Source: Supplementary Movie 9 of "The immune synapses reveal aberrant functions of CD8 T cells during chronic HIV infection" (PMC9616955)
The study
The authors place human blood CD8 T cells from HIV-negative people and people living with HIV on glass-supported lipid bilayers that mimic a target cell surface, and film the contact (synaptic interface) each cell makes. The bilayer carries fluorescent anti-CD3 antibody, which binds the T-cell receptor complex, and ICAM-1, the ligand of the integrin LFA-1.

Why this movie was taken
It is one of a set recording granule release by cells with different kinds of interface. It shows one live CD8 T cell; its donor and subset are not stated in the movie legend. Green is anti-CD3 and red is anti-CD107a Fab added in solution, which labels CD107a exposed at the cell surface when granules are released (both TIRF); blue is ICAM-1 (wide-field). Single merged panel, 100x objective. Cells adhered for 2 min, then one image per minute; 29 frames. No clock or scale bar is visible in the frames supplied.

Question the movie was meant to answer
Where and when does CD107a signal appear at the contact, relative to anti-CD3 and ICAM-1?

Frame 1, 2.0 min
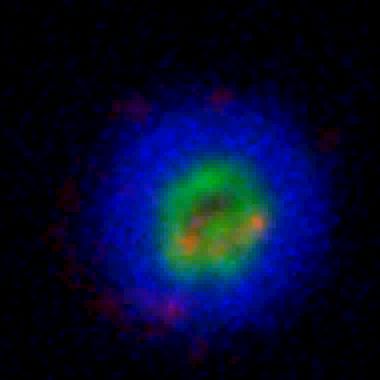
A CD8 T cell kills by sealing itself against a target and secreting perforin and granzymes into the contact. Here a bilayer stands in for the target: anti-CD3 gathers and triggers the T-cell receptor complex, while ICAM-1 engages LFA-1, which in other T-cell work forms an adhesive ring around the receptors. Receptor signalling normally thins cortical actin and draws the microtubule-organising centre and granules to the contact. Fusion then exposes CD107a, a granule-membrane protein, to the Fab in solution. The movie asks where and when that happens.

At 2 min the cell has already sorted its receptors from its integrins: anti-CD3 is concentrated in a compact central domain, surrounded by a broad, nearly complete ICAM-1 ring. The anti-CD3 domain has an elongated gap low in both ligands, possibly a secretory zone. CD107a is already exposed, with two bright spots and weaker signal in one half of the anti-CD3 domain, one spot beside the gap and the other at the domain's margin. Release has therefore probably begun, although a single frame cannot time it. Fainter CD107a patches at the ring's outer edge could be CD107a already on the surface, peripheral release, or Fab stuck to the bilayer.

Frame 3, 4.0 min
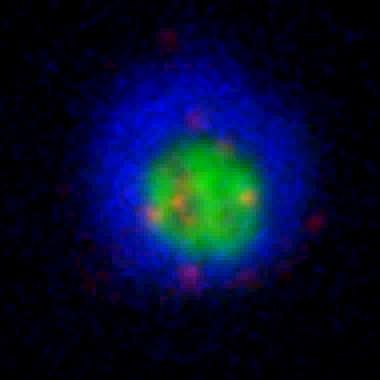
The cell keeps feeding triggered receptors into the centre of the contact: the anti-CD3 domain brightens by about a third and rounds up, while the ICAM-1 ring persists but becomes thinner on one side. Inward actin flow probably carries the receptor clusters. The whole contact also creeps toward the ring's broader side, by about a fifth of the receptor domain's width in 2 min, as expected of a cell that is still slightly polarised, although stage drift is not excluded. The elongated gap is still open at 3 min, with a bright CD107a spot at one end, but by 4 min anti-CD3 has filled much of it, leaving smaller dim pockets. CD107a lines the largest pocket, which supports a link between low-receptor membrane and granule fusion.

CD107a remains in discrete spots, including one at the domain's margin, and another margin spot is clear by 4 min. The diffuse signal seen earlier has faded a little, perhaps through spreading or endocytosis. New fusion and movement of exposed CD107a cannot be separated at one image per minute. Peripheral CD107a patches change position every minute, which makes Fab fixed to the bilayer less likely and mobile cell membrane more likely.

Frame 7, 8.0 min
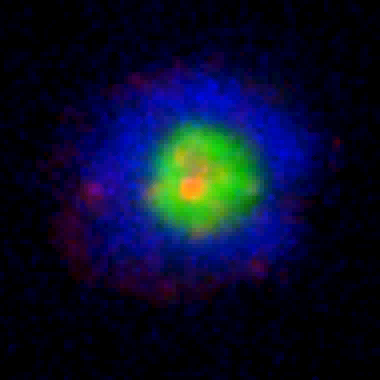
The cell is now exposing CD107a mainly at one central site inside the anti-CD3 domain, probably because its granules are being delivered repeatedly to the same stretch of membrane. A bright spot forms near the old gap by 5 min and persists at 6 min. At 7 min the signal is divided between smaller spots, and at 8 min it is concentrated in the largest spot so far. Total CD107a over the receptor domain has about doubled since 4 min, so merging of already exposed spots cannot be the whole explanation; new fusion fits, with slow Fab labelling as a possible contributor. The timing is close to that in mouse killer T cells, where granules reach the synapse about 6 min after contact (PMC4448150). Anti-CD3 now surrounds this spot, and a small receptor-poor pocket containing CD107a remains beside it. The margin spot opposite the old gap has faded by 8 min.

From 6 min, weaker CD107a also builds up in an arc along the outer edge of the ICAM-1 ring, and by 8 min it follows much of the cell's perimeter. It probably marks thin, mobile edge membrane carrying CD107a that spread from earlier release or was already on the surface; peripheral fusion or nonspecific Fab binding to the cell remains possible.

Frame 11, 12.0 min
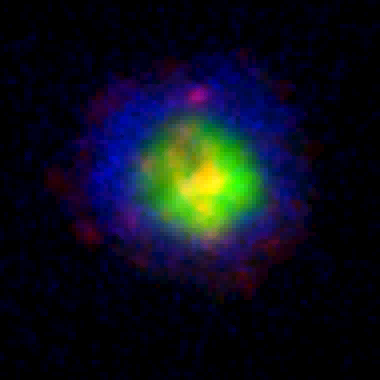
The cell keeps one dominant CD107a patch in the receptor-rich centre while the membrane around it is remodelled. The patch's bright core roughly doubles in area between 8 and 12 min, but between 9 and 10 min it shifts by about a quarter of the domain's width or is replaced by a neighbour. Granules may therefore be fusing repeatedly within one central zone rather than at one fixed point. At 9 min a second bright spot appears near the edge of the anti-CD3 domain. By 10 min a receptor-poor pocket has reopened between the two, lined by CD107a, so the gap's earlier filling was not permanent. The main spot is large and round at 11 min while the second breaks into weaker pieces; at 12 min CD107a forms an irregular central patch, through fresh fusion, merging or both.

From 10 min anti-CD3 overlaps the brightest CD107a strongly, so exposed CD107a is not confined to receptor-poor membrane. Receptor clusters may be moving in after fusion, or granules may fuse into receptor-bearing membrane. A shared origin in shed vesicles is less likely, because receptor-bearing vesicles shed by helper T cells carry very little CD107a (PMC6748831).

A compact CD107a spot in the ICAM-1 ring at 12 min could be off-centre release or moving membrane. A general haze at 9 and 10 min hides weak edge signal, but by 12 min the outer arc has broken into shifting patches, fitting mobile edge membrane.

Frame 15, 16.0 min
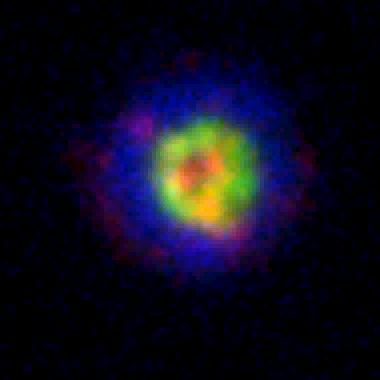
The cell has reorganised its centre into a ring of receptors around a CD107a-rich pocket, as expected if a secretory domain has opened within the receptor cluster; in other killer T cells this domain lies beside the central receptors, inside the integrin ring (PMC4448150). The anti-CD3 domain contracts by about a tenth, probably through continued inward actin flow. At 13 min a small receptor-poor pocket lies beside the dominant CD107a patch; by 14 min it is larger and partly lined by CD107a, and at 15 min CD107a fills much of it. Clearing therefore begins before CD107a fills the pocket, which argues against incoming granule membrane alone pushing receptors aside. Local receptor movement or uptake could contribute. Total CD107a over the domain does not rise as the pocket fills, and the neighbouring patch weakens, so lateral spread could account for most of that filling. Total signal then increases by about a fifth at 16 min, which fits fresh exposure at that point.

At 16 min CD107a flanks the pocket's dimmer middle, and a strong patch overlaps anti-CD3 near the domain's edge, so segregation remains incomplete. Spots in the ICAM-1 ring shift or disappear between minutes, giving no sign of a stable peripheral release site.

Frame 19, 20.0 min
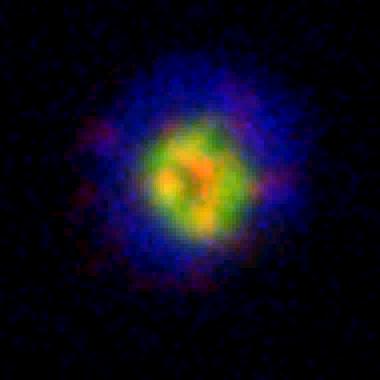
The cell keeps its receptor-poor pocket open for the whole interval, so this is a more durable domain than the earlier gaps, while exposed CD107a builds up mainly on its receptor-rich rim. At 17 min CD107a is strongest along one side of the pocket, and the patch near the domain's edge has weakened. That patch is strong again at 18 min, and by 19 min another has formed on the pocket's opposite side. The pocket itself is not emptied: its CD107a dips by only about a sixth to 19 min and is back at its earlier level by 20 min, when the rim signal is the highest of the interval. At 20 min the pocket looks smaller and shallower, partly because anti-CD3 is less sharp; CD107a is dim along one side of it, with an arc along the other and a separate patch over anti-CD3. The rim patches could be fresh fusion beside the pocket, or CD107a spreading outward and becoming trapped among receptor clusters.

At 19 min compact CD107a spots appear at the anti-CD3 domain's border and in the ICAM-1 ring, but most are gone or diffuse a minute later. Brief off-centre fusion is possible, as is moving membrane; sustained CD107a exposure remains central.

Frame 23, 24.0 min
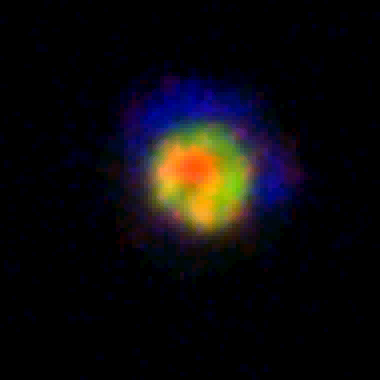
The cell is losing its integrin ring on one side while CD107a stays exposed at the centre, so central exposure does not depend on an intact ring from minute to minute. ICAM-1 encircles the receptors through 22 min, narrows at 23 min, and by 24 min is mostly a crescent, with the weakest side about a tenth as bright as the strongest. A general drop in ICAM-1 brightness would not explain such lopsided loss. LFA-1 bonds have probably released there as the actin-rich edge retracted; in other T cells, loss of synapse symmetry precedes renewed crawling (PMC7049817), but here the receptor domain stays in place.

The receptor-poor pocket persists throughout. CD107a shifts around its rim to 22 min, covers it at 23 min and forms an intense central spot at 24 min, in the part where anti-CD3 remains lowest. Total CD107a over the receptor domain barely changes between 20 and 24 min, although the brightest signal is clipped, so inward gathering of the rim patches could account for the spot; fresh fusion into the pocket is possible but not required. Compact CD107a spots bordering the receptors at 23 min have mostly faded a minute later.

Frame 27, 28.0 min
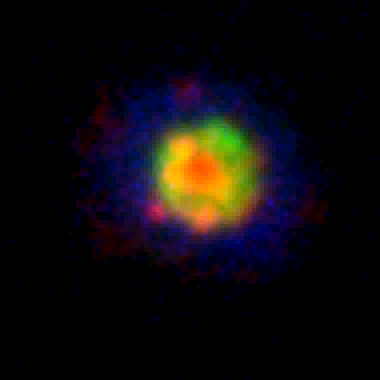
The cell regains adhesion around its whole contact while keeping CD107a exposed at the centre, so the lopsided integrin loss at 24 min was a temporary retraction, not the start of detachment. The ICAM-1 crescent gives way to weak, patchy signal at 25 and 26 min, closes into a ring around the receptors by 27 min and is broader at 28 min, with CD107a patches farther out. The edge has probably re-spread. The new ring is dim, which could mean fewer or less clustered LFA-1 bonds, but ICAM-1 has been fading since early in the movie, inside and outside the contact, so bleaching probably contributes.

The central CD107a spot stays in place every minute, inside the receptor-poor pocket, as does a patch at the domain's margin. Both stand out even at 26 min, when all three signals dip together, probably from an imaging change. Such persistence fits repeated fusion nearby, but also exposed CD107a retained in the pocket. CD107a brightens beside the central spot by 28 min, largely overlapping anti-CD3.

A compact CD107a spot lies at the receptor domain's border at 27 min, and another with little anti-CD3 appears just outside the opposite border at 28 min, perhaps from off-centre fusion or moving membrane. Sustained exposure remains central, inside the integrin zone.

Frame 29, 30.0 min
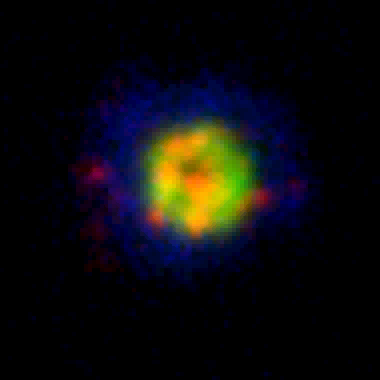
The cell thins out the CD107a at its central site within a minute, so exposed granule membrane there is not simply held in place. The receptor-poor pocket beneath it is not new; it stayed low in anti-CD3 while CD107a filled it, and it now shows again because CD107a there has dropped by at least a quarter. By 29 min the large spot has shrunk to one side of the pocket, and at 30 min the pocket's middle is darker still, with CD107a along its receptor-rich rim and in a band reaching the domain's margin. Total CD107a over the receptor domain is nearly unchanged, so lateral spread is the simplest explanation; some endocytosis, or local membrane lifting out of the TIRF field, remains possible.

The compact off-centre spot is absent at 29 min, but one reappears near the same place at 30 min, now touching the receptors; another lies at the opposite border. Repeated brief fusion or moving membrane remain possible. ICAM-1 stays dim around the receptors, so adhesion holds.

Across the movie, CD107a is already exposed at 2 min, increases more than threefold over the receptor domain by about 20 min and then levels off. It remains mainly central, inside the integrin zone when that is intact, occupying both receptor-poor pockets and their rims.

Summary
A CD8 T cell kills by triggering its receptors, sealing the contact through LFA-1 and fusing lytic granules inside that seal. By 2 min this cell has already gathered anti-CD3 into a central domain within a broad ICAM-1 ring, and CD107a is exposed in spots within and at the margin of that domain. CD107a over the domain then about doubles between 4 and 8 min, when it concentrates in one large central spot, and exceeds three times its 4 min level by about 20 min before levelling off. From 13 to 16 min the receptor domain contracts around a receptor-poor pocket, which persists to the end. CD107a fills the pocket at 15 min, builds on its rim to 22 min, and occupies it intensely from 23 to 28 min. At 24 min ICAM-1 is reduced to a one-sided crescent, and a dim ring closes again by 27 min. At 29 to 30 min CD107a thins in the pocket but not over the domain as a whole. The cell never visibly detaches.

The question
The movie answers "where" fairly clearly and "when" only partly. CD107a appears mainly within the anti-CD3 domain, inside the ICAM-1 zone when that zone is complete: roughly two-thirds of its signal early, and about four-fifths or more from 23 min. It occupies receptor-poor pockets (15, 16 and 23 to 28 min) but also overlaps anti-CD3 on their rims (10 to 12, 20 and 30 min), so it is not confined to receptor-free membrane. Weaker patches lie in and beyond the ICAM-1 ring (8, 16 and 30 min), without a stable site. Exposure precedes or coincides with the first frame, so its onset is missed. The net rises from 4 to 8 min and again by 16 min suggest further release. The central spot at 24 min comes without a clear net rise, so it could be gathered from the rim. One-minute sampling cannot resolve single fusions.

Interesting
The receptor-poor pocket enlarges at 14 min before CD107a fills it at 15 min, and it keeps its place whether CD107a is dense or sparse there. Local clearing may prepare a secretory site; confidence is moderate for the order and low for the cause. Imaging actin, granules and a pH-sensitive granule reporter every second would test it.

CD107a stops increasing by about 20 min. Release may slow as cortical actin returns, which ends granule fusion in other killer T cells (PMC7177831), or uptake may balance it; display clipping also hides some late increase. Slow Fab labelling could add to the earlier rise, but a companion cell with a focal interface, filmed with the same Fab, loses CD107a over time, so labelling alone need not produce one. A fusion reporter would separate these. CD107a also covers much more of the receptor domain late than at 2 min, but shed vesicles are an unlikely cause, since those of helper T cells carry little CD107a (PMC6748831).

ICAM-1 becomes lopsided at 24 min while central CD107a is intense, then surrounds the receptors again. Central CD107a exposure tolerates brief local loss of adhesion, but fresh fusion then is unproven. Interference reflection with a fusion reporter would test whether the seal opens, and many cells would show whether this recurs.

